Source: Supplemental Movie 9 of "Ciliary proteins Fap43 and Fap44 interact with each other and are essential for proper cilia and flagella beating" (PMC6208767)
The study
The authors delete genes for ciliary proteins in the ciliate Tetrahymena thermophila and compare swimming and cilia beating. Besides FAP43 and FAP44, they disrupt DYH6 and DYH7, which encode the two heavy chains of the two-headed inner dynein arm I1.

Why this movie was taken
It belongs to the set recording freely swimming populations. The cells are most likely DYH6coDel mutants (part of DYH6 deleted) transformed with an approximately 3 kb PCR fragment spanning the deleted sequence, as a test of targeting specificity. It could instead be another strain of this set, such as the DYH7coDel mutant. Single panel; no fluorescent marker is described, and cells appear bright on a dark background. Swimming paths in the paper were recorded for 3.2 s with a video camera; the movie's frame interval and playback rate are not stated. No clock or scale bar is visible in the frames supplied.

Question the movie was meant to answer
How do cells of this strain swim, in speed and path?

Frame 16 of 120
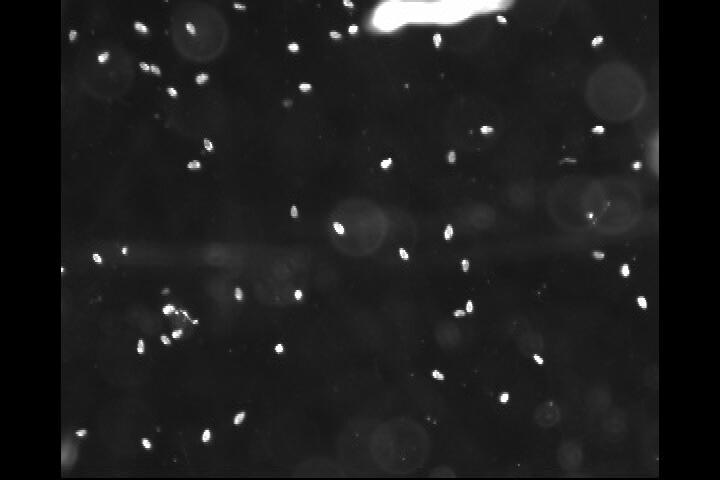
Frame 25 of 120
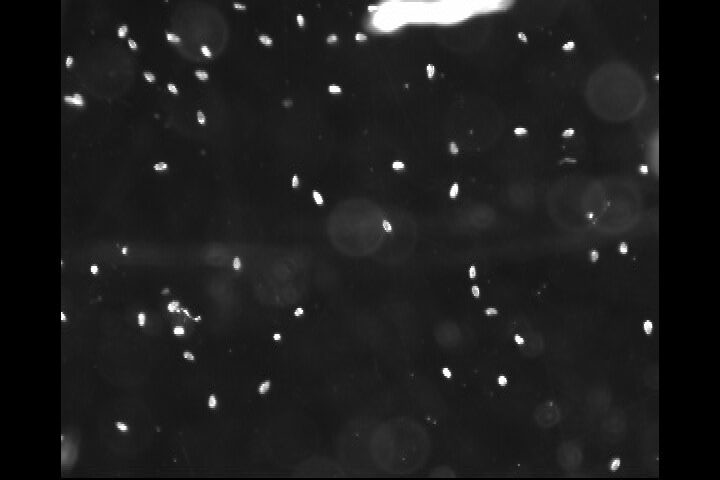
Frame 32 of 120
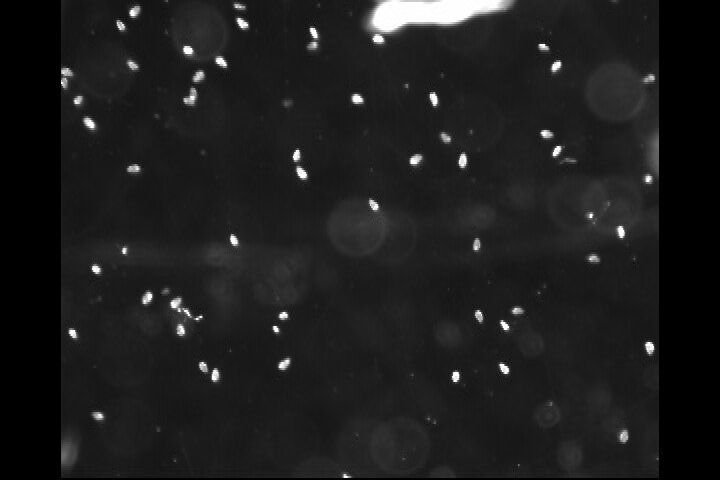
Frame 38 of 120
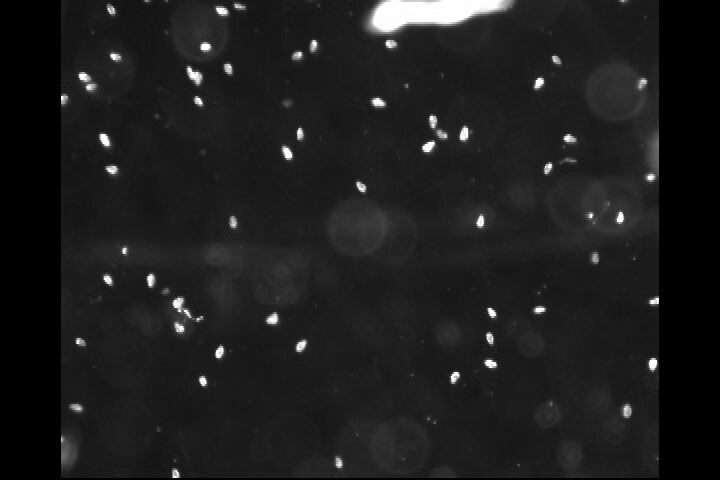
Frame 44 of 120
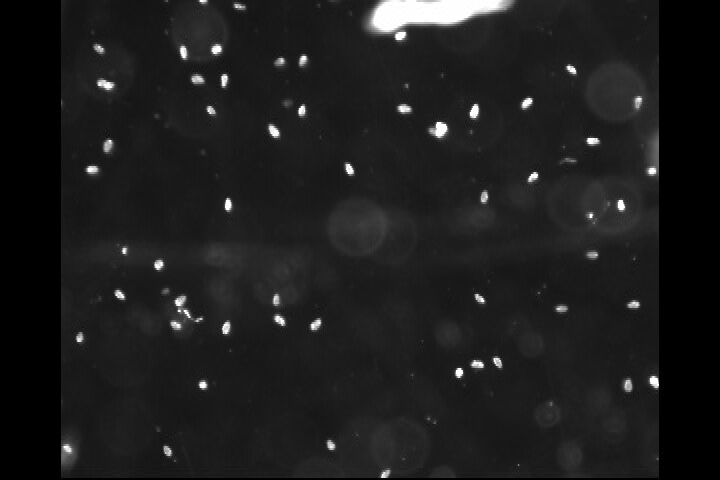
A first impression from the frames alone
A second slow spinner turns in the same sense and at nearly the same rate as the first. The notes follow one counterclockwise spinner at the right (about one turn per 32 frames) and treat other slow turners as isolated swings. In the close-ups, an upper-left cell stays within about one body length from about frame 4 to 55. Its long axis lies crosswise near frames 14, 28, 44 and 62-65, passing through oblique and upright in one consistent order that reads as counterclockwise. That is a half turn about every 14-18 frames. A slow cell at almost the same place, perhaps the same one after crowded frames 75-92, runs through the same order again: upright near 96, crosswise near 102, upright near 110. Two distant cells sharing sense and period, roughly three times the 10-11 frame rocking period, is not expected from unrelated tethers. Inference: this may be a chiral swimming mode, such as a tilted cell precessing against a chamber wall, a thrust imbalance fixed by the cell's asymmetric oral side, or a strain trait. With only two or three cells, agreement in sense could be chance.

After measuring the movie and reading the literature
Slow cells pivot both ways; no common handedness
A second nearly stationary Tetrahymena cell does turn counterclockwise on the spot at roughly the rate of the first, but of 12 turning cells in the film 7 went counterclockwise and 5 clockwise, so turning as such has no common handedness, although the three longest-lasting tight pivots do share one sense.

Two limits come first: no other swimming film was examined, because the five movies I opened were small 100-frame files, cilia close-ups in the two I viewed, and the film carries no depth. Any cause given here is therefore inferred.

Most cells in this film of Tetrahymena cruise in nearly straight, slightly wavy lines. A few hardly travel, and the first reader noticed two that turn counterclockwise at a similar pace. I measured the long axis of every cell in every frame.

The observation is real. The right-hand spinner turns 1336 degrees in 119 frame intervals, about 32 frames per turn. The upper-left cell turns 310 degrees in frames 1-32 and 269 in frames 41-70, or 36 and 39 frames per turn, with 97% of steps counterclockwise. It keeps turning through a contact with a neighbour. A cell of matching shape and brightness at the same place turns another 237 degrees in frames 95-120; crowding in frames 81-94 leaves its identity probable. So this is most likely two cells, not three.

The claim of a common chiral mode fails on a wider count. Of 12 cells that turned at least 150 degrees one way within 20 frames, seven went counterclockwise and five clockwise. The clockwise ones are plain by eye, and one had earlier drifted the other way. Rates vary from 5 to 16 degrees per frame within the right spinner alone, so 32 against 38 frames per turn is unremarkable.

Some measurements point the other way. Among the slowest turners the count is five to two. The three long, tight pivots are all counterclockwise, which chance gives one time in four. They are also the three least sharp of the 12 turners, as if they lay at another depth. That subset was picked after seeing the data, and sharpness does not say which surface, but a wall-dependent handedness for long pivots stays open, at about one in six.

The strain idea is unlikely. Halos and debris match Fig. S4G, rescued DYH6coDel cells, whose swimming distance is like wild type. The text passages I read do not mention pivoting cells.

The closest paper I opened describes Tetrahymena rotating on the spot for a few seconds while recovering from a calcium stimulus (PMC8531007); another mentions spinning or small circles after repellents (PMC3657412). Stalled cilia at a wall giving unequal thrust (PMC6284593) is a plausible cause here. What remains is a well-measured case of ordinary pivoting, plus a three-cell hint.

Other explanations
1. Chiral wall mode limited to long, tight pivots, with opposite senses at the two surfaces (about 20%). For: 3 of 3 counterclockwise; all three less sharp than the other 9 turners, consistent with another depth. Against: n = 3, subset chosen after seeing the data; sharpness does not give depth or direction; by sense alone the two groups do not differ in sharpness (7 vs 5, p = 0.53); no clockwise long pivot was found to represent the other wall; track 43 changes sense. Test needed: refocus, which cannot be run here. 
2. Tether to debris or glass (about 10%). For: small excursions (7-25 px). Against: upper-left cell drifts; no debris visible under it; pivot-point fit gave 2-5 px levers in varying directions. 
3. Strain trait of I1 mutants (about 2%). Against: field matches Fig. S4G, the rescued DYH6coDel strain, which swims like wild type. Untested in the mutant films. 
4. Tracking artefact (about 1% for frames 1-70): excluded by the every-frame strip and 97% same-sense steps.

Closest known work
Nearest, PMC8531007 (opened): T. thermophila adapting to a Ca2+ stimulus stop helical swimming with "rotation on spot for a few seconds", then swim forward. Same: on-the-spot rotation, then release. Different: stimulus-induced, 3D, no common sense stated in the passages read. Left as new: only the count of senses and rates in one unstimulated population, and an unproven shared sense in three long pivots. 
PMC3657412 (opened): repellents make Tetrahymena jerk, swim in small circles or spin; no sense or rate in the passages read. 
PMC6284593 (opened): cilia touching a wall stall, giving unequal thrust; sliding and stopping, no chiral pivot in the passages read. 
PMC3794946 (opened): cells slowed at the water-air interface; no sense of in-plane pivoting in the passages read. 
PMC8622496 (opened): no match for rotation terms. 
PMC5832702 (abstract only): escape from a narrow gap. A handedness search found nothing closer.

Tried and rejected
Population bias in turn sense: none (7 vs 5 cells); 5 vs 2 among the slowest, too few to judge. Slow-window count of 11 to 0 set aside as repeated sampling of few cells, but reported. Focus as a depth proxy: no difference by sense (sharpness p = 0.53, area p = 0.27; summed brightness p = 0.07, clockwise cells brighter), but the three long pivots were the least sharp (a check was a failed run). Tether lever fit: inconclusive. Tracks 84 (clockwise, -329 deg, nearly end-on at times) and 127 (clockwise, small and noisy, then merged) excluded from the count; including them would make it 7 to 7. Repeat in other films failed through my choice of files.

